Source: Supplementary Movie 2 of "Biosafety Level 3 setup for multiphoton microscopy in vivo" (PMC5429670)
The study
The authors build sealed cabinets around a multiphoton microscope and its laser so that dangerous pathogens can be imaged, and try the setup on mouse lung with and without Mycobacterium tuberculosis infection.

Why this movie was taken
It is the uninfected (naive) condition, for comparison with infected lung. The tissue is a live vibratome slice (cut at about 900 µm) from an agarose-inflated lung of a Macblue x CD11c-YFP mouse, kept in medium at 37 °C. Macblue (Csf1r-driven CFP; probably the blue/cyan cells) marks mainly monocytes, then alveolar macrophages and neutrophils; CD11c-YFP (probably the yellow/green cells) marks mainly alveolar macrophages and dendritic cells. The colours are not keyed in the frames. Single panel, from a 3D stack (listed as "44m", probably 44 µm deep). 30 frames; the printed clock runs from 0 to about 24 min 41 s, so about 51 s apart if evenly spaced. Scale bar 30 µm. The colour bar labelled "Time" is probably for track colouring, not cell fluorescence.

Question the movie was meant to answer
How do the Macblue and CD11c-YFP cells behave in uninfected lung: do they move or change shape, and do the two populations differ?

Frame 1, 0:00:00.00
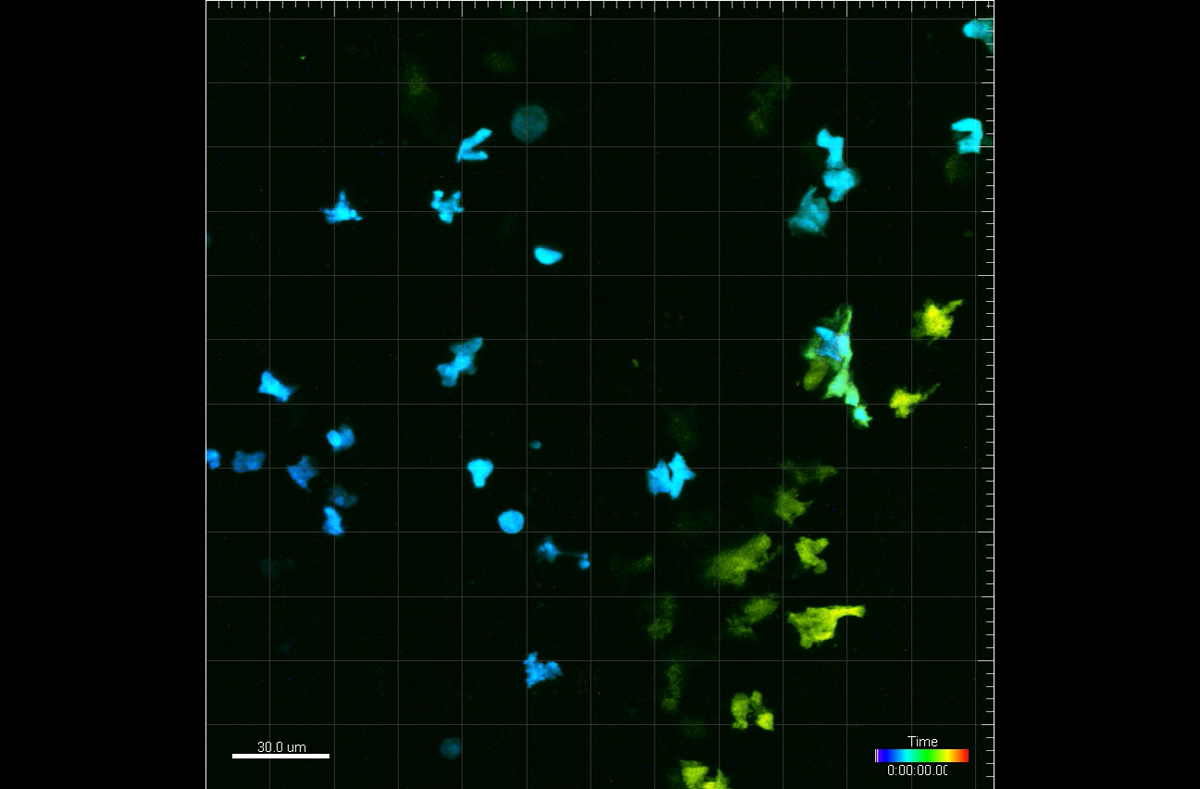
The naive lung slice holds two overlapping sets of resident immune cells, set in unlabelled alveolar walls, capillaries and agarose-filled airspaces that stay dark. In intact lung, monocytes patrol or wait in the capillaries and interstitium, alveolar macrophages clear particles from the airspace surface, and dendritic cells sample antigen with extended processes. The slice has no blood flow or breathing, so any displacement should come mostly from the cells' own actin-driven crawling, or from tissue drift. The movie asks how much these cells move and reshape without infection.

The cells that are probably Macblue CFP-positive are mostly small, about 8–12 µm, and scattered singly or in pairs. Many are lobed or bent, as expected of monocytes that are crawling or squeezed into narrow capillaries, while a few are smoothly round and may be resting, unattached or damaged. The probable CD11c-YFP cells gather in a separate neighbourhood; several are larger, up to about 20 µm, with ragged edges and blunt or tapering processes that suit macrophages or dendritic cells. One elongated cluster carries both signals, which could mean co-expression, as in alveolar macrophages, or closely apposed cells overlapping in depth. These shapes suggest living, spread cells, but motility cannot be judged from one time point.

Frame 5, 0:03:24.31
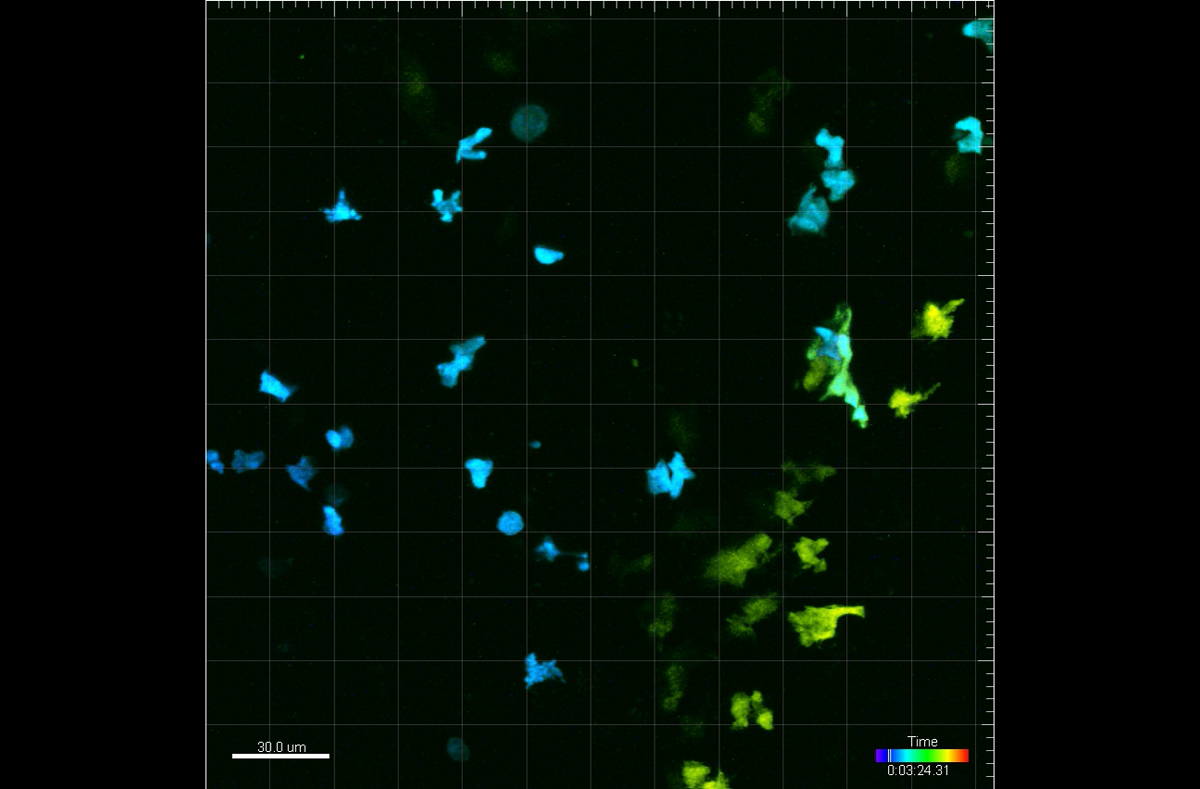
Most resident cells hold their ground over these three and a half minutes, but one dim, probably Macblue-positive cell in the loose group at the tissue's left side is clearly active. It goes from spread to compact within about 50 s, stretches out again in a new direction, then fades almost completely. Its neighbours stay in place, so slice drift is unlikely. Two of them lose about a fifth of their CFP, part of a slow, uneven dimming of Macblue cells that could be bleaching or leak, but this is too gradual to explain a cell that first brightens, changes shape and then fades within about 100 s. Probably it is a monocyte crawling out of the imaged depth, its actin cortex repeatedly protruding and contracting, though sudden loss of CFP from a damaged cell cannot be excluded.

Smaller changes occur elsewhere in this population: the arched cell near the right edge becomes more compact, and a faint rounded cell at the bottom shifts about 2 µm, becomes oval and loses about 30% of its CFP. The probable CD11c-YFP cells keep their outlines and processes, which suits sessile macrophages or dendritic cells. The first hint is therefore a few mobile Macblue cells among a mostly stationary majority.

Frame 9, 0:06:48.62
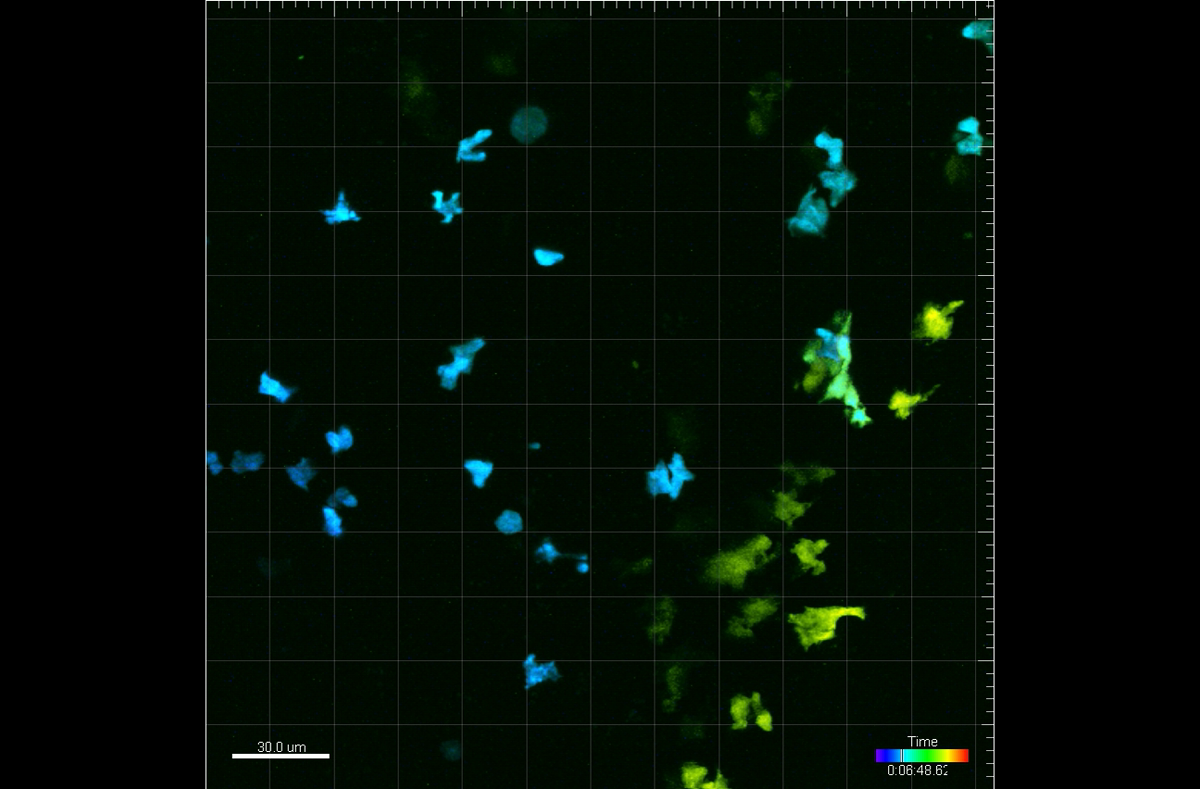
The active, probably Macblue-positive cell in the left-hand group has come back, so its fading was probably a move within depth and not loss of CFP. It reappears within about 50 s as a spot only about 3 µm wide, broadens into an oval and then a spread body, and ends brighter, about 8 µm long and reaching away from its starting point. This order suits a cell pushing a protrusion back into the imaged volume and pulling its body after it, driven by actin at the front and myosin contraction behind. It advances only about 3 µm sideways, so it is probing locally more than migrating; a second cell arriving at the same site cannot be excluded.

The arched cell near the right edge redraws into two lobes joined by a narrow waist. The faint oval cell at the bottom shifts back by about 2 µm and falls below half its starting CFP, while its outline becomes rounder. The double-labelled cluster draws its narrow upper CD11c-YFP-positive end down by about 3 µm by 5:58, then pushes about half of that out again, so its edge cycles while its body stays anchored. Most other Macblue cells and the single CD11c-YFP cells stay in place.

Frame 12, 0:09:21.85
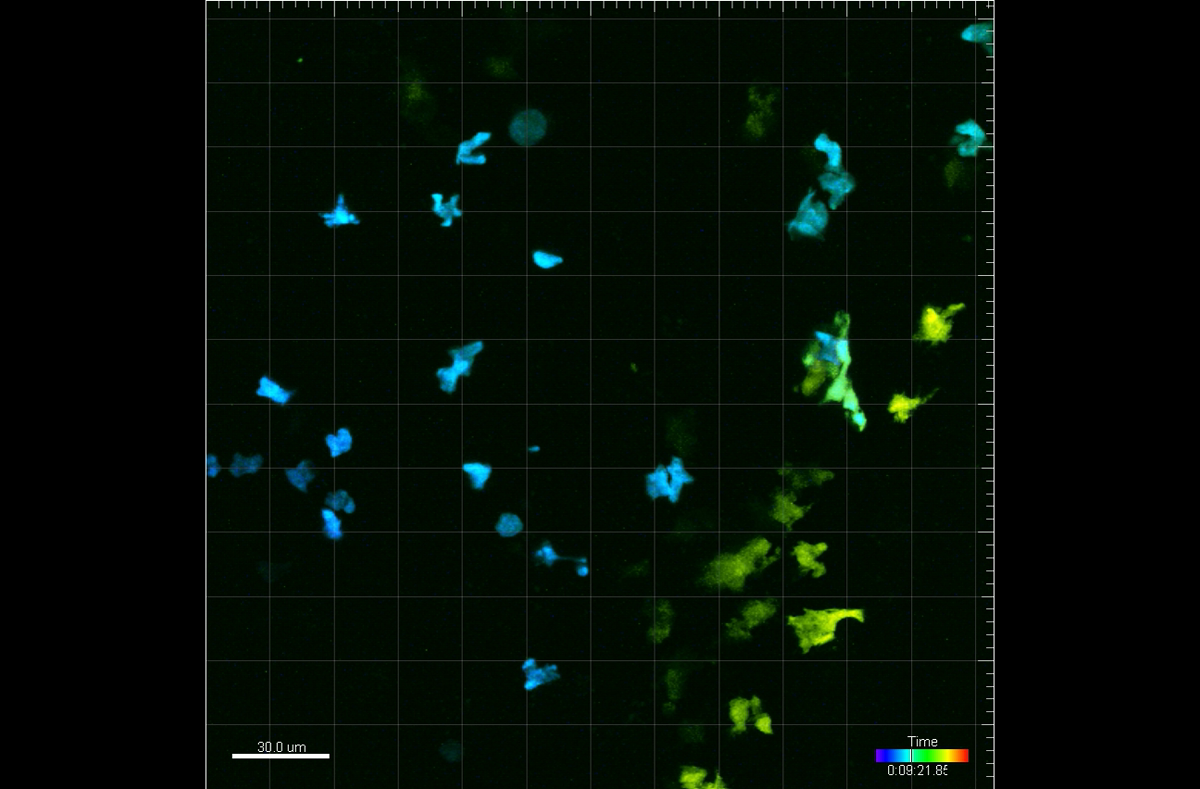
The resident cells keep remodelling their edges without migrating: both populations shift by only about 1 µm, together and in the same direction, which is tissue drift and not crawling. The active, probably Macblue-positive cell in the left-hand group first draws in its outstretched side and rounds up within about 50 s, then pushes a lobe out on the same side again, so it covers about the same length and area as before. Its repeated reaching does not lead to travel. The cell near the right edge closes its waist and returns to an arch, which also looks like cycles of protrusion and contraction around a fixed attachment.

The double-labelled cluster narrows its lower foot from a broad, blunt end into a taper over about two and a half minutes, while its upper tip rises about 2 µm and then slips back about 1 µm. Probably actin-rich edges there are extending and retracting while the body stays anchored, as in a cell sampling its surroundings, though a tilt in depth could contribute. Nearer the top of the tissue, a dim CD11c-YFP cell withdraws one arm by about 5 µm and is left with a forked upper end, so reshaping is not confined to Macblue cells. The bright CD11c-YFP cells keep their bodies and long processes.

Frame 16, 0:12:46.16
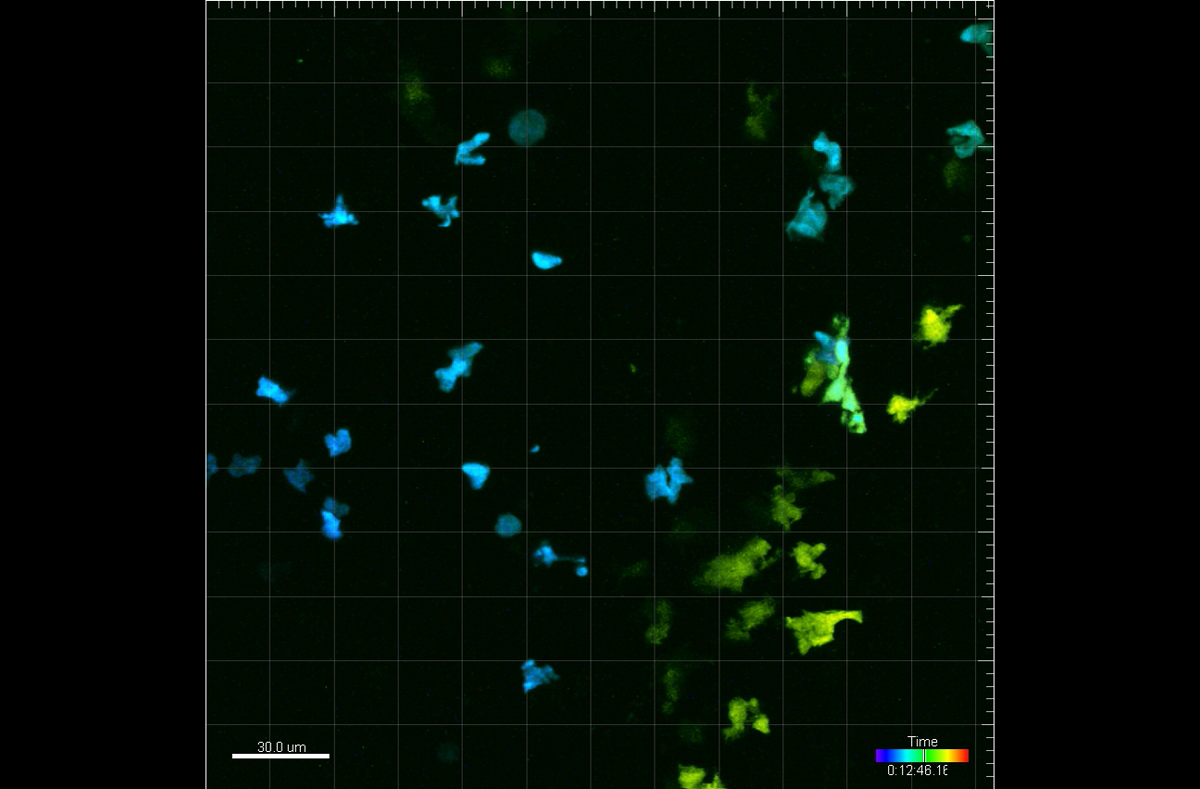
The double-labelled cluster spreads its lower foot again, reversing the earlier narrowing: the taper widens over the first 100 s or so, then stays blunt and about 6 µm across. Its upper tip meanwhile draws down by about 2 µm and partly recovers. A bright core rich in Macblue signal now sits within the foot's patchy CD11c-YFP-positive margin, which probably means thin, actin-driven lamellae are being pushed out around an anchored body. Two apposed cells sliding over each other could look similar.

In the upper left tissue, the more central of two star-shaped, probably Macblue-positive cells changes late, swinging and pushing an arm about 3 µm outward while its far side stays put, so it extends without yet moving its body. In the left-hand group, the dim lobed Macblue cell draws in against its brighter neighbour, by contraction or by slipping behind it in depth, and begins to spread out again in the last 50 s. The arched cell near the right edge spreads wider again.

Near the lower edge of the CD11c-YFP group, one lobed cell starts to push a thin foot outward, by about 1 µm so far. The other CD11c-YFP cells keep their bodies and long processes, so both populations remain largely sessile, with cycling edges rather than travel.

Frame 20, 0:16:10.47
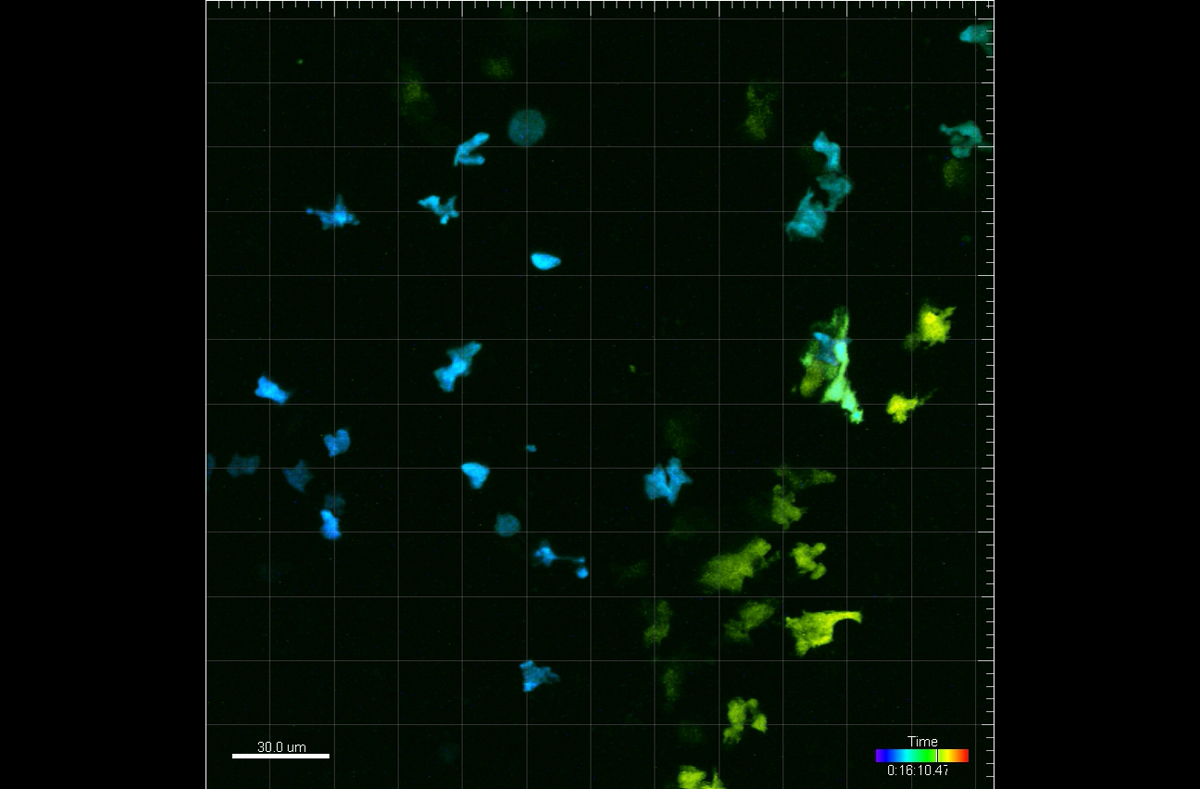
The double-labelled cluster is shifting its active edge from one end to the other while its middle stays anchored. Its lower foot tapers and draws back by about 3 µm over the whole interval, while its narrow upper knob opens from about the midpoint into a broad, thin CD11c-YFP-positive veil that reaches nearly 4 µm sideways. Probably actin assembly now favours the upper edge as contraction withdraws the lower one, although apposed cells could be doing this independently.

The nearby bright CD11c-YFP cell also reshapes: it shortens its process by about 2 µm while a faint lobe appears on its opposite side. The lobed CD11c-YFP cell lower down pushes its thin foot out by another 1 µm. Remodelling is therefore not confined to the Macblue cells.

Among these, the outer of the two star-shaped cells, until now almost unchanging, pushes out an arm by about 4 µm, mostly in the last 100 s, with its far side still fixed and its CFP becoming dimmer. The more central star adds less than 1 µm to its own arm. The arched cell near the right edge extends a knobbed arm, and the dim cell in the left-hand group shrinks and fades, probably retracting or moving out of depth. No cell body travels clearly.

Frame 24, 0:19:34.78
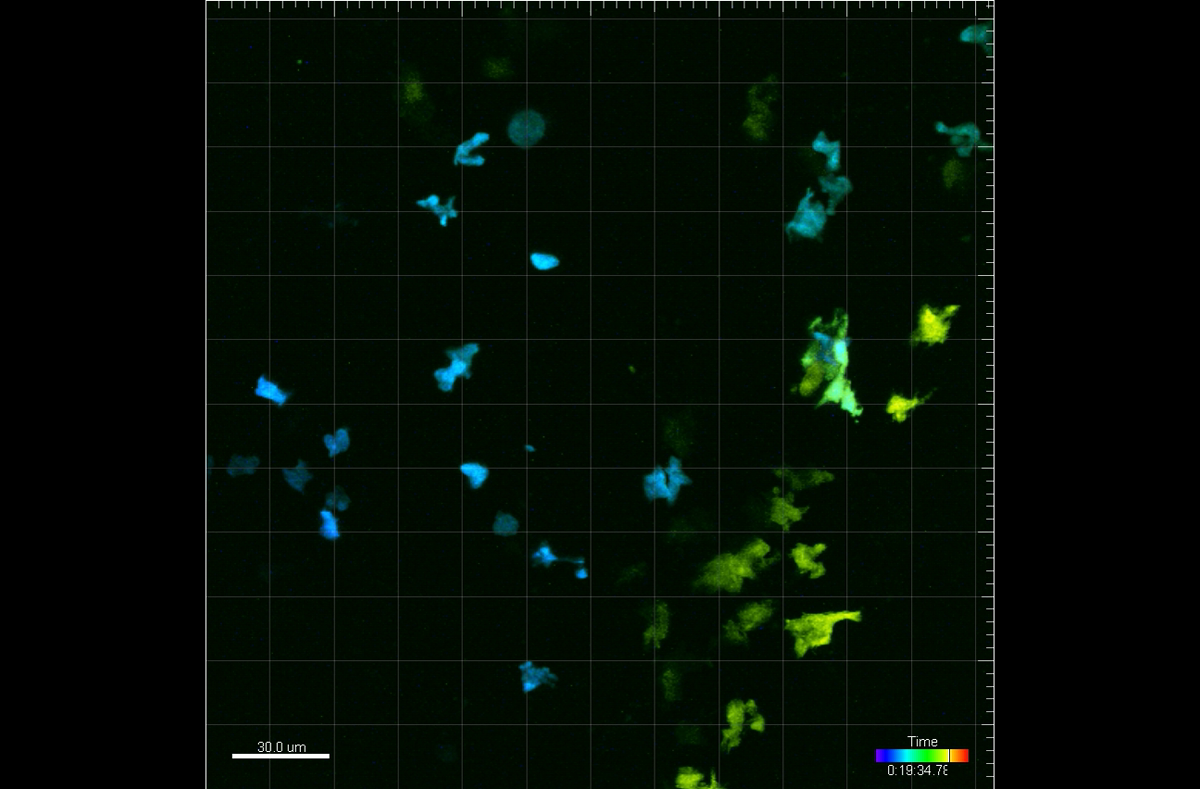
The outer star-shaped Macblue cell loses nearly all its CFP signal within about 100 s. Its arm lengthens by a further 1–2 µm while the cell fades to about 60% of its starting CFP, then the whole cell dims at once between about 17:53 and 18:44, keeping its outline and extended arm, and only a trace remains by 19:35. Loss without displacement suits soluble CFP leaking through a ruptured membrane, so this cell may have died, perhaps from slicing or laser stress. A quick exit from the imaged depth remains possible, but the other star-shaped cell keeps a steady signal through the same 100 s, arguing against general bleaching or focus drift as the cause.

In the left-hand group, the dim Macblue cell spreads again beside its brighter neighbour and becomes two-lobed, so its earlier fading was reversible.

The double-labelled cluster opens its thin upper CD11c-YFP-positive veil into separate finger-like projections while the body holds, probably through uneven actin assembly and retraction. Its lower foot withdraws another 2 µm and leaves a separate speck, about 1.4 µm wide, where its tip had been, probably a piece shed from a retracting attachment.

The bright CD11c-YFP cell regrows its shortened process, and the lobed one lower down extends its foot by about 2 µm more. Most other cells remain sessile.

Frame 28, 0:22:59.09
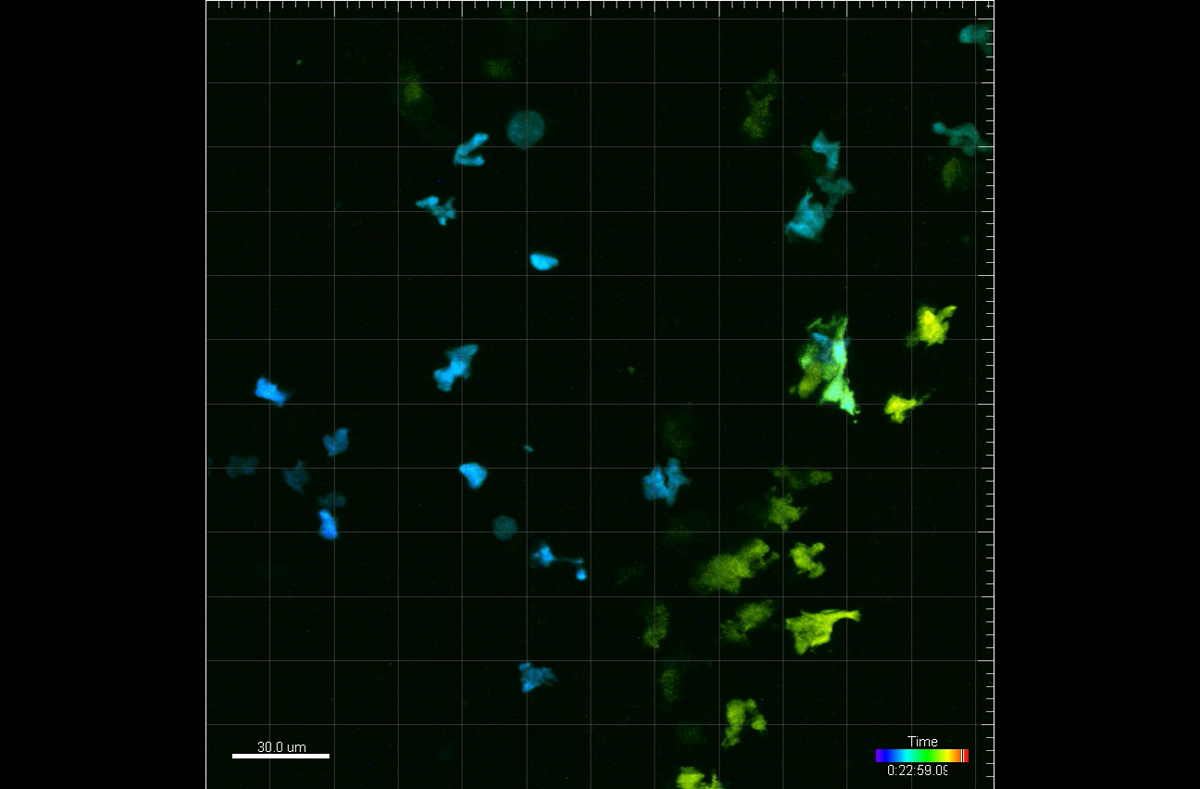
The outer star-shaped Macblue cell does not recover: only three very faint specks persist within its former outline, near its corners, more than four minutes after the abrupt dimming. The left-hand cell that faded early on had returned within a few minutes, so this favours permanent loss of CFP, probably by membrane rupture with small remnants still attached, although a lasting exit of the body from the imaged depth is still possible.

The double-labelled cluster withdraws at both ends while its middle stays anchored. The main upper finger sinks by about 1 µm, while a thin CD11c-YFP-positive strip persists beside it. The lower foot narrows and its side spur shortens, probably because contraction now outpaces actin assembly there. The speck left below the foot stays put, separate from the cell.

Nearer the top of the tissue, the dim CD11c-YFP cell pushes its upper arm outward again by up to about 3 µm, then pulls part of it back. The lobed CD11c-YFP cell near the bottom stops advancing its foot.

In the left-hand group, the dim Macblue cell flattens into a thin strip above its brighter neighbour, and the arched cell near the right edge opens its hook. The other cells of both populations shift less than 1 µm together, which is drift, and stay sessile.

